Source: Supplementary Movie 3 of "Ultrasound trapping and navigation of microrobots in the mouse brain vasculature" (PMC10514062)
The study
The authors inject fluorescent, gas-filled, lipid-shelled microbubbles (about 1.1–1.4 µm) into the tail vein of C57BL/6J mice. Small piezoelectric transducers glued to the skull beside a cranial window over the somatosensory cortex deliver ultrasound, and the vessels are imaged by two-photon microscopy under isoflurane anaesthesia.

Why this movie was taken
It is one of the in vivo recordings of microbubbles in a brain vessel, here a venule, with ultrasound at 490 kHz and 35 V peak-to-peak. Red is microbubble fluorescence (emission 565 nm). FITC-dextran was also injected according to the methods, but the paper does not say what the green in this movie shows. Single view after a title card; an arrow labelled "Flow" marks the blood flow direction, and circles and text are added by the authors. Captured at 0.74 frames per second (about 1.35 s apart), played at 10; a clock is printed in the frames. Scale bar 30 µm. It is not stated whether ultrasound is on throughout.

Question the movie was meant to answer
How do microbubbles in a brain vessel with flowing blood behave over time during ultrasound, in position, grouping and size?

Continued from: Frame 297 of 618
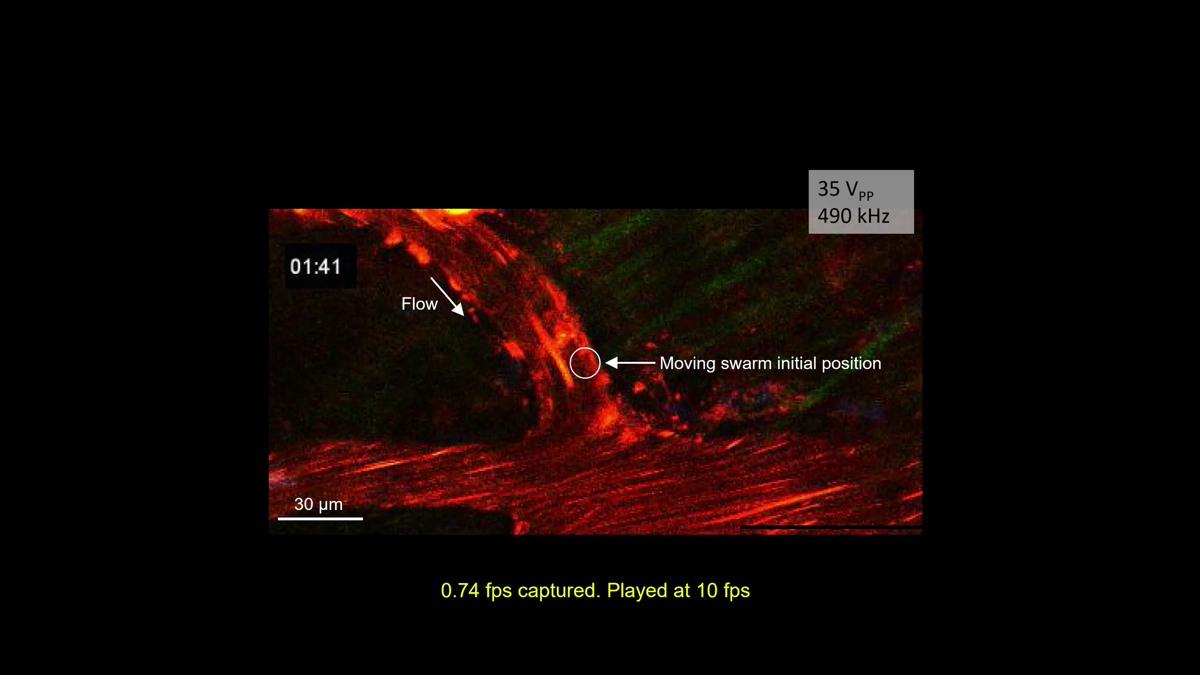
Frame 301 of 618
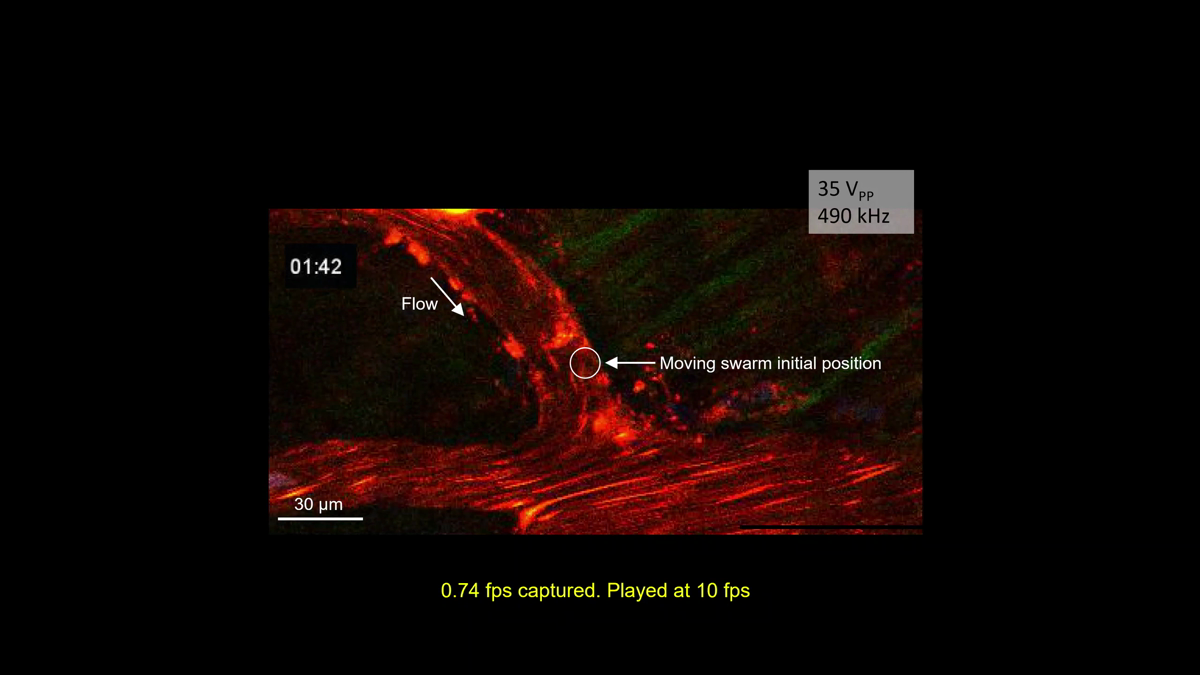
The venule clears the passing bubbles but keeps the marked cluster, so holding force and drag still balance over this single capture step. The roughly 25 µm streak beside the cluster at 101 s is gone by 102 s, while the cluster remains just upstream of the circle as a compact, grainy body about 10 µm across. It neither advances nor clearly gains material, so those bubbles were in transit, and close passage again does not bring visible capture.

Bubble signal at the junction corner on the cluster's wall remains bright and looks slightly more compact. Slow, sheltered flow where the two streams meet probably lengthens bubble residence there, although this view cannot separate bubbles that stay from bubbles that are replaced.

In the larger vessel, blood draws a bright bubble signal into a curved streak around a bend in the far wall. Bubbles there may be rounding the bend or entering or leaving another branch; this view does not show which.

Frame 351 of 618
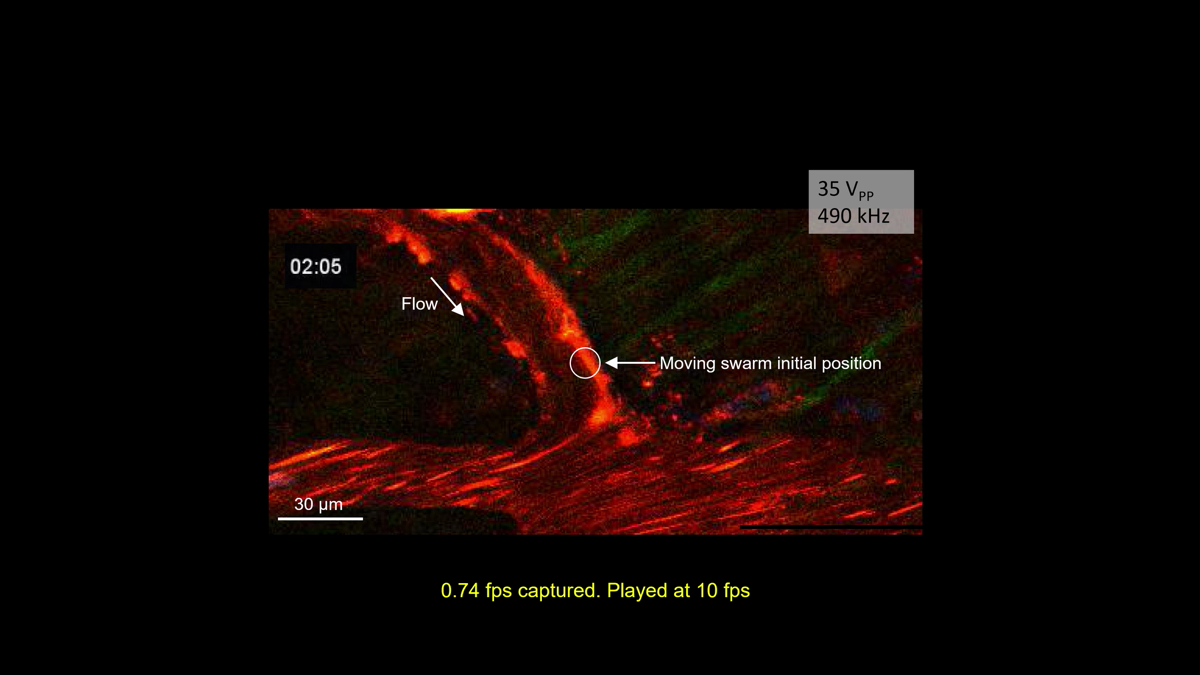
The venule keeps perfusing while the marked cluster holds its place, and bubbles now also line much of the wall beside it. From 102 to 125 s the cluster stays just upstream of the circle, with no net advance. At 113 s, fine parallel bubble streaks curve from the side venule into the larger vessel, so flow has not stalled.

The cluster is broadest at about 101–108 s, when its persistently bright area reaches roughly 105 µm² with tails along the wall; by 122 s the tails have shrunk and it is back near 65–80 µm². Bubbles that joined it were therefore only loosely held. Capture from passing bubbles elsewhere is also brief: a bright group at the starting site at 106 s is gone by 109 s.

By 125 s bubble signal forms a nearly continuous band, roughly 60–75 µm long, running past the cluster to the junction. Acoustic force may be pressing bubbles into the slow wall layer, but the tail curving into the larger vessel suggests at least some are still draining. One capture cannot show retention, and the band obscures the cluster's limits.

The junction-corner patch stays at nearly the same site throughout; bubbles there are probably retained or repeatedly replaced.

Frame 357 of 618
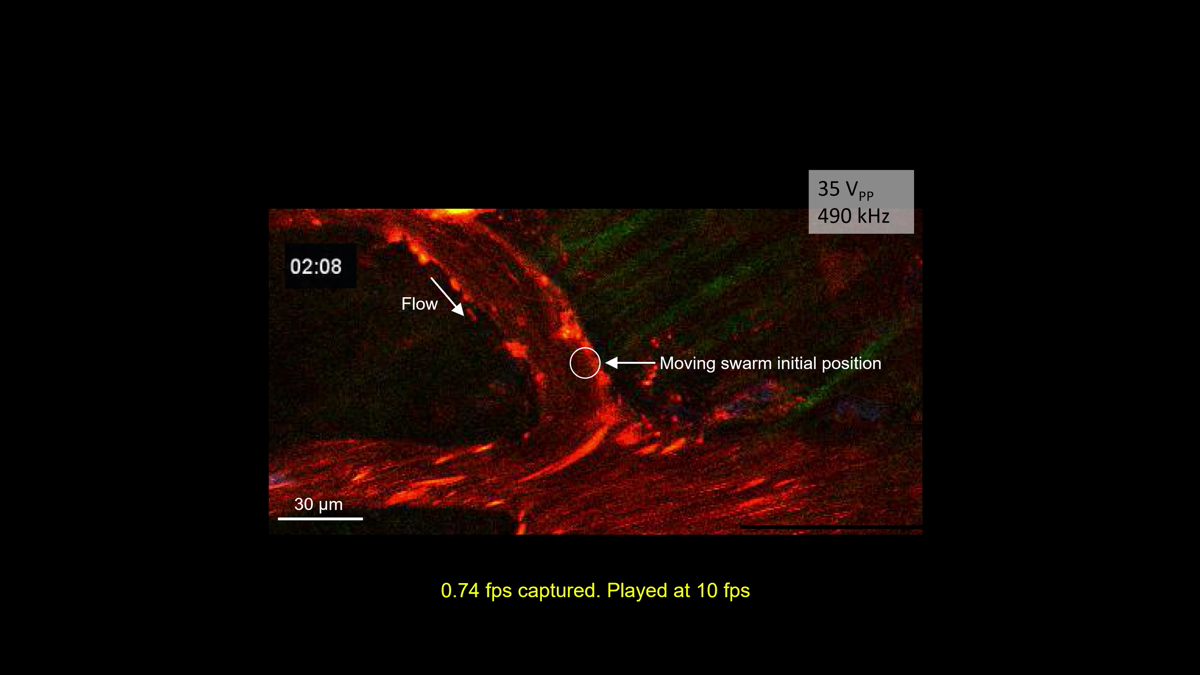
The venule flushes out most of the bubbles that lined the wall but keeps the marked cluster. The nearly continuous band seen at 125 s has broken up by 126 s, so it was mainly a passing surge, not the wall-layer retention I had suggested. Some thin, patchy signal remains along that wall at 128 s.

With the band gone, the cluster is distinct again just upstream of the circle, still about 10 µm across, grainy and no farther upstream. That dense supply therefore added nothing measurable to it, suggesting that attraction between bubbles, if acting, rarely overcomes drag here.

The junction corner looks like a leaky holding site. Its compact patch turns diffuse by 126 s, and at 128 s a streak roughly 35 µm long curves from there into the larger vessel, probably bubbles draining away, while a neighbouring patch stays. On the opposite wall near the junction, a bright group at 126 s is gone by 128 s, though the large fixed patch upstream persists.

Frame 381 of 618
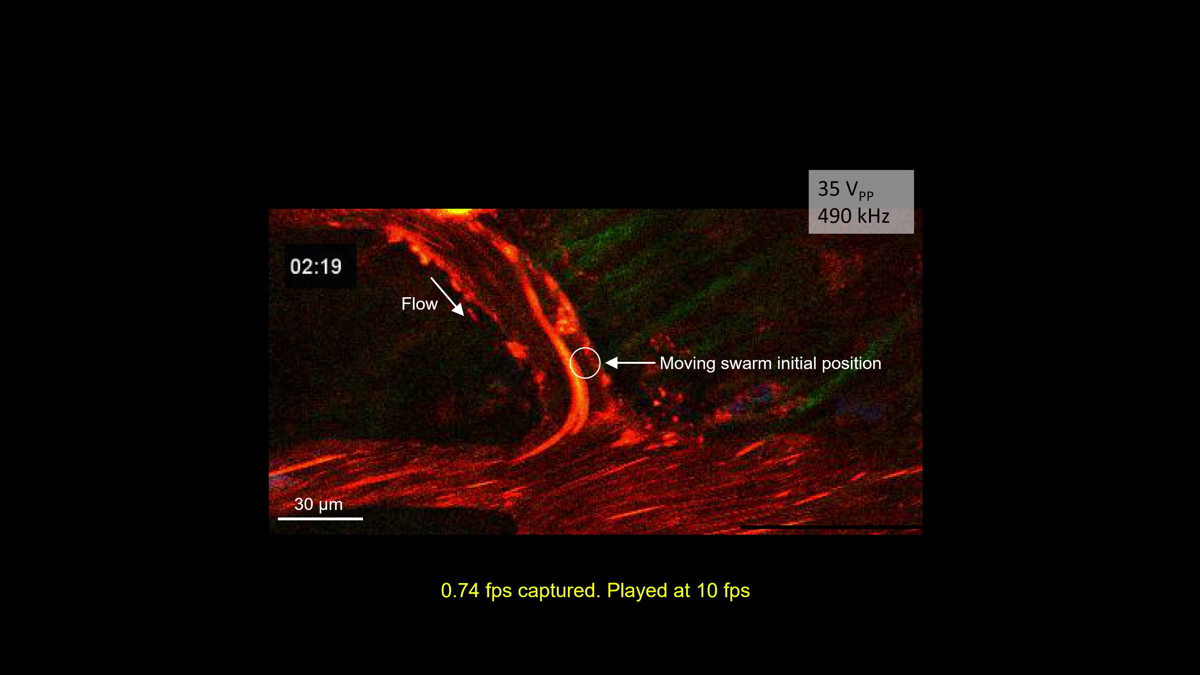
The marked cluster starts upstream again while the venule sends a dense bubble stream past it. After holding at about 12 µm from its start, it gains roughly 2–3 µm between 130 and 139 s, its downstream edge clearing by about 2 µm as it contracts into a more compact body. The small spots ahead of it move upstream too. The force on it therefore exceeds drag again, or the loss of its trailing bubbles lowers drag; the movie does not separate these.

At 136 s it looks brighter and broader on its lumen side, as capture would predict. At 138 s a ring of small spots about 10 µm across lies there instead, and by 139 s it too is gone. The ring could be a loose bubble group or bubbles around a passing blood cell; either way nothing was lastingly added.

The 139 s stream, roughly 80–95 µm long, skirts the cluster with a thin dim gap and curves smoothly into the larger vessel. Blood flow here is probably laminar and bends around the obstacle. The streak may be a file of bubbles or one group drawn out by scanning, so its length is not a swarm size. Its upstream end lies beyond the cluster, favouring supply from upstream over shedding.

The fixed patch opposite persists, and the junction-corner signal changes shape without vanishing.

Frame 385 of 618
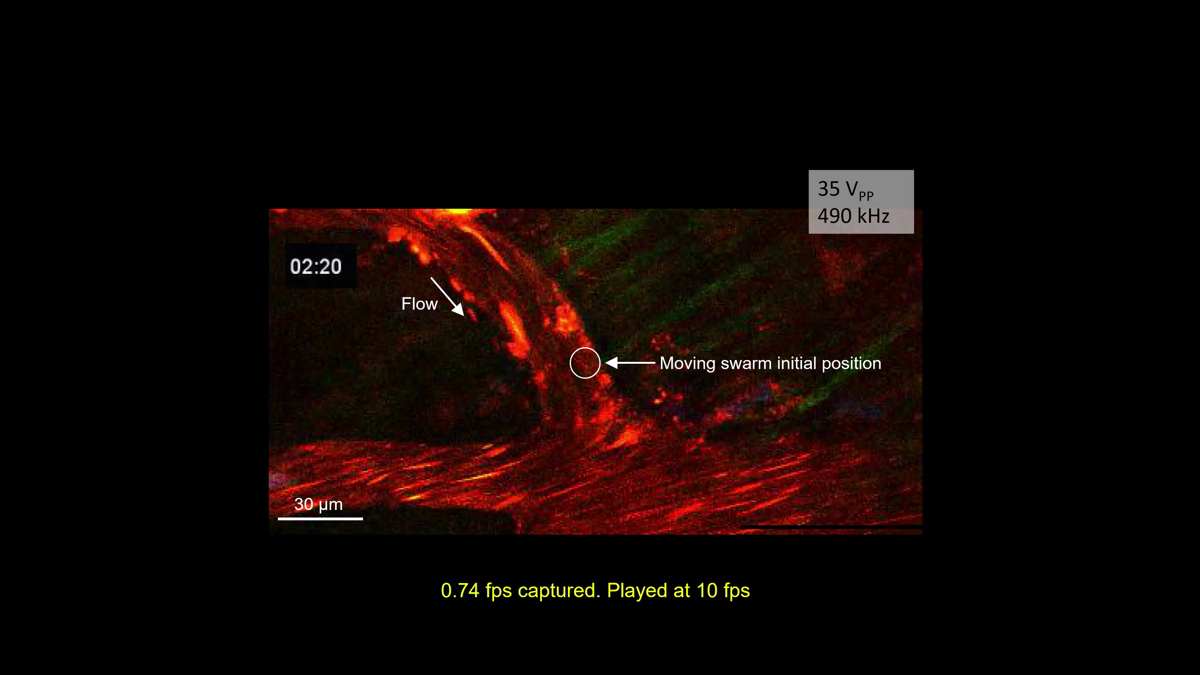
The venule clears the long bubble stream within one capture but keeps the marked cluster. The stream that skirted the cluster at 139 s is gone at 140 s, so those bubbles were in transit, and the cluster remains just upstream of the circle, about 10 µm across and grainy, without measurable advance or enlargement. Signal that trailed upstream from it along the wall has largely disappeared, which suggests those bubbles were only loosely held or passing.

Blood now brings bubbles down the opposite side. An elongated group, roughly 20 µm long including the fixed patch, lies against that wall, and a separate streak of similar length follows nearer the inlet. Bubbles may be slowing against the retained patch, but earlier brightening there was transient, so capture needs persistence.

At the junction corner, bubble signal is denser and reaches a little way up the cluster's wall. Some may be left over from the stream, consistent with the leaky holding site.

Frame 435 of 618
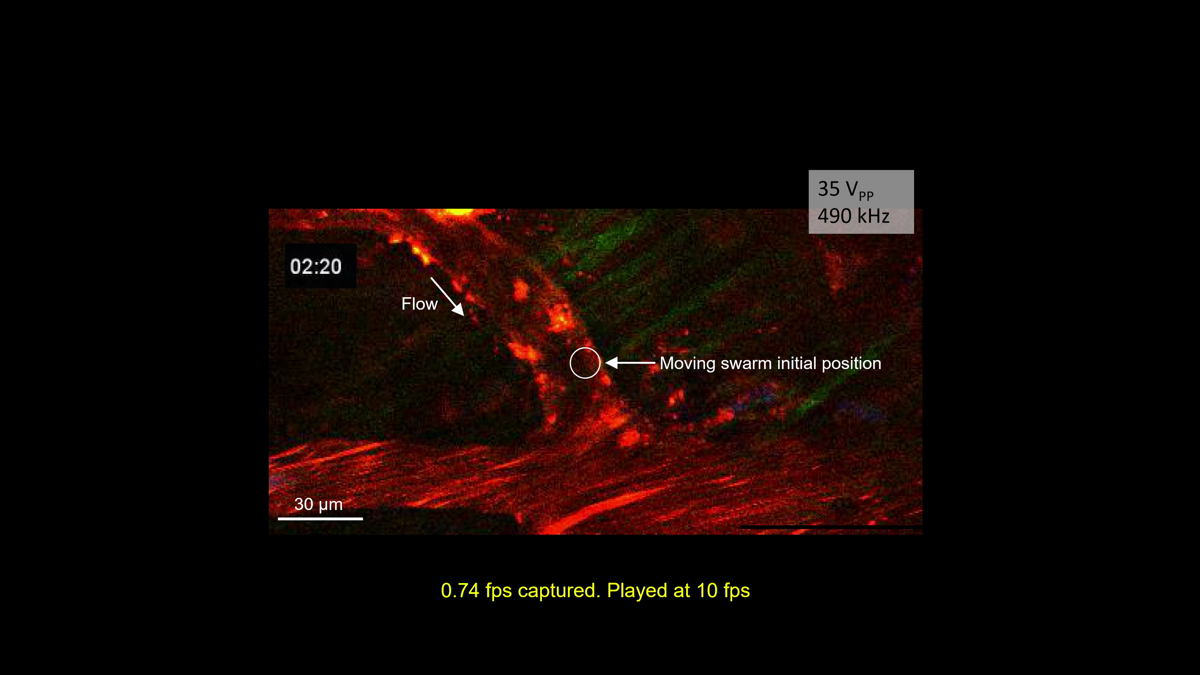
The venule still holds the marked cluster against its flow without visibly moving or enlarging it. The printed clock stays at 140 s while bubble streaks keep changing, so it has evidently stopped; the earlier pace suggests roughly 20 s more. Throughout, the cluster remains just upstream of the circle as a grainy body about 10 µm across.

A streak arrives on its upstream side and the cluster then looks brighter and longer along the wall, but by the next view it is compact again, so any captured bubbles were only loosely held. The elongated group opposite has likewise shrunk to the fixed patch, so slowing there did not become capture.

In the last view, a separate compact group about 5–8 µm across sits in the lumen roughly 15 µm upstream. Its lack of streaking could mean bubbles slowed or briefly held, but one capture cannot decide. Long streaks in the larger vessel confirm that blood still flows there.

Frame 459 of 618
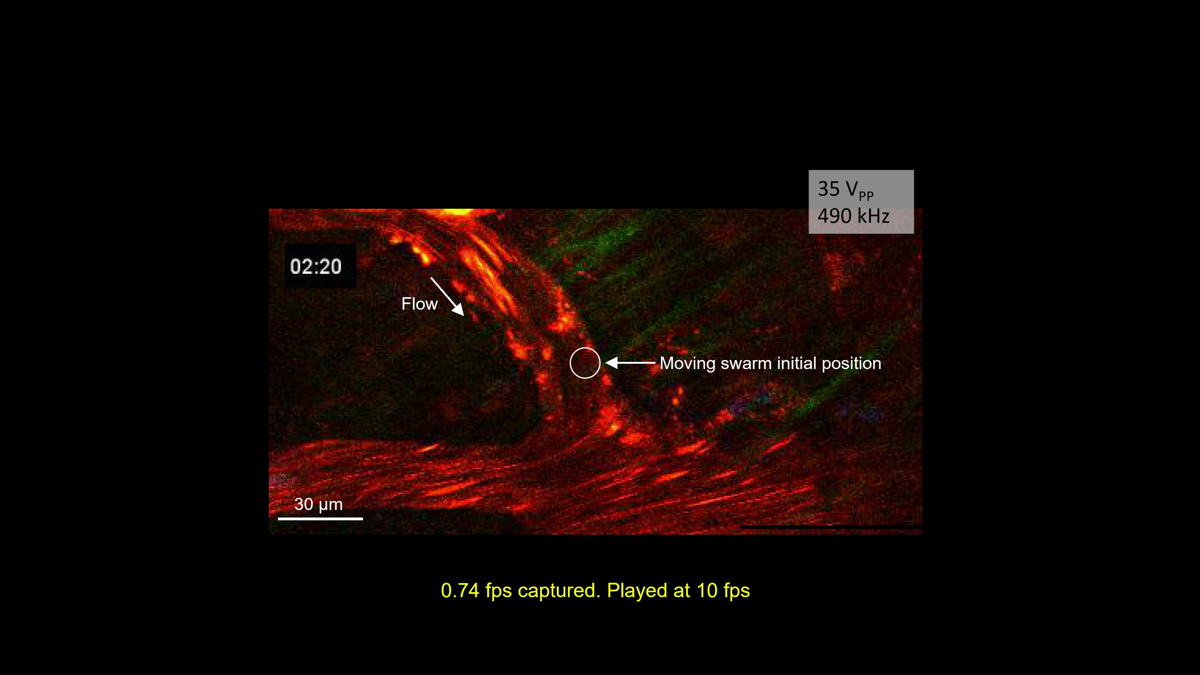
The venule keeps delivering bubbles to the marked cluster and washing them away, over what the earlier pace suggests is about 10 s. The separate group in the lumen is gone by the next view, so it was passing or only briefly held. Soon afterwards a broad streak reaches the cluster's upstream side and seems to merge with it, but one view later the cluster is again a compact, grainy body about 10 µm across. Capture, if any, is again not lasting.

Measured from the circle's centre, the cluster sits roughly 16–18 µm upstream and makes no clear advance in this interval. Two small spots remain a few micrometres ahead of it at a nearly constant distance, as they would if the main body and its neighbours were held by the same force or the same support.

Blood uses the remaining lumen freely. A streak bends around the opposite junction corner into the larger vessel, then several parallel streaks, up to about 35 µm long, fill the lumen upstream. These smoothly curving paths fit laminar flow past a retained wall cluster.

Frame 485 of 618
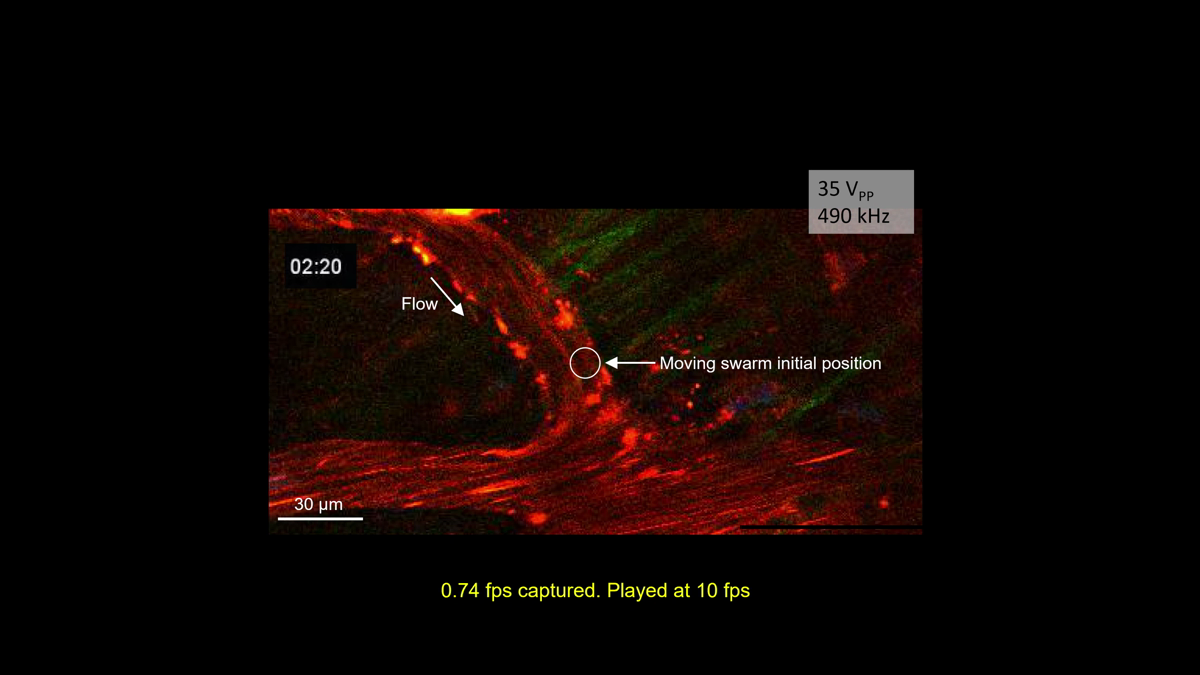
The venule keeps draining past a marked cluster that neither travels nor visibly grows over about 11 s by the earlier pace (the clock is still stopped). The cluster stays roughly 18 µm upstream of its start, with any shift near 1 µm, and remains a grainy body about 10 µm across. Its hold now looks much like that of the fixed patch opposite, so either balanced acoustic force and drag or adhesion could explain it; a view with ultrasound off would separate them.

Capture again fails to last. A bright group gathers along the wall between cluster and circle but is gone by the next view, without enlarging the cluster. As bright streaks in the side lumen thin out, the cluster persists, suggesting retained bubbles rather than constant replacement.

Blood repeatedly curves bubbles around the opposite corner into the larger vessel. At the cluster-side corner, the leaky holding site finally extends toward the circle with a new compact group, seen in one capture only.

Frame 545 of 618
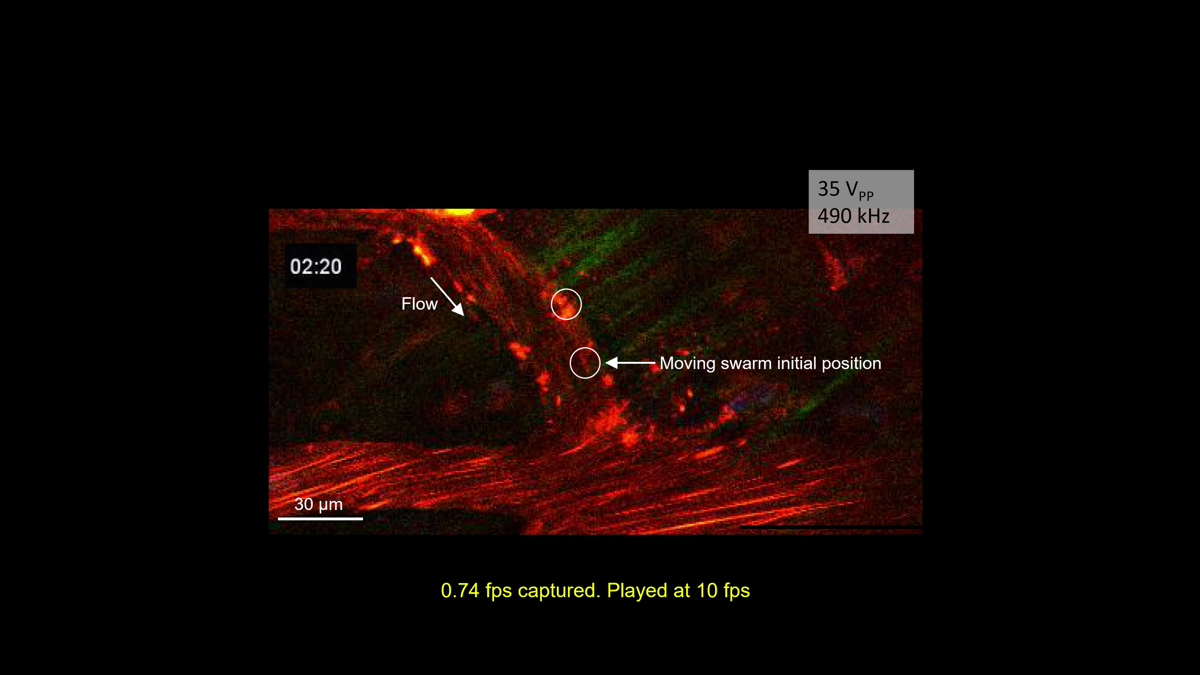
The marked cluster moves upstream again while the venule keeps perfusing past it, ending about 21–22 µm from its start, where the authors have added a second circle around it. At the earlier pace this interval lasted about 25 s, and the gain of roughly 2–3 µm is carried by the whole body, downstream edge included. The overall mean is near 0.1 µm/s, but travel has come in bouts separated by long holds, so the balance between holding force and drag evidently shifts with time. Continued movement makes firm adhesion to endothelium a poor explanation.

The cluster does not end larger. It is now about 7 by 11 µm, and its persistently bright area, 35–50 µm², is no greater than at the start and less than half its broadest extent. Bubbles gained earlier have probably been lost or shed, although fibrous tissue beside the vessel brightens at the same time, so a focal shift may hide part of it.

Blood again clears loosely held bubbles: an elongated group on the opposite wall and a small body at the starting site both disappear, while the fixed patch remains. At about 204 s a ring of small spots about 10 µm across sits in the lumen near the cluster for one capture. At the cluster-side corner, a bright group thins and then broadens to about 15 µm, fitting leaky retention.

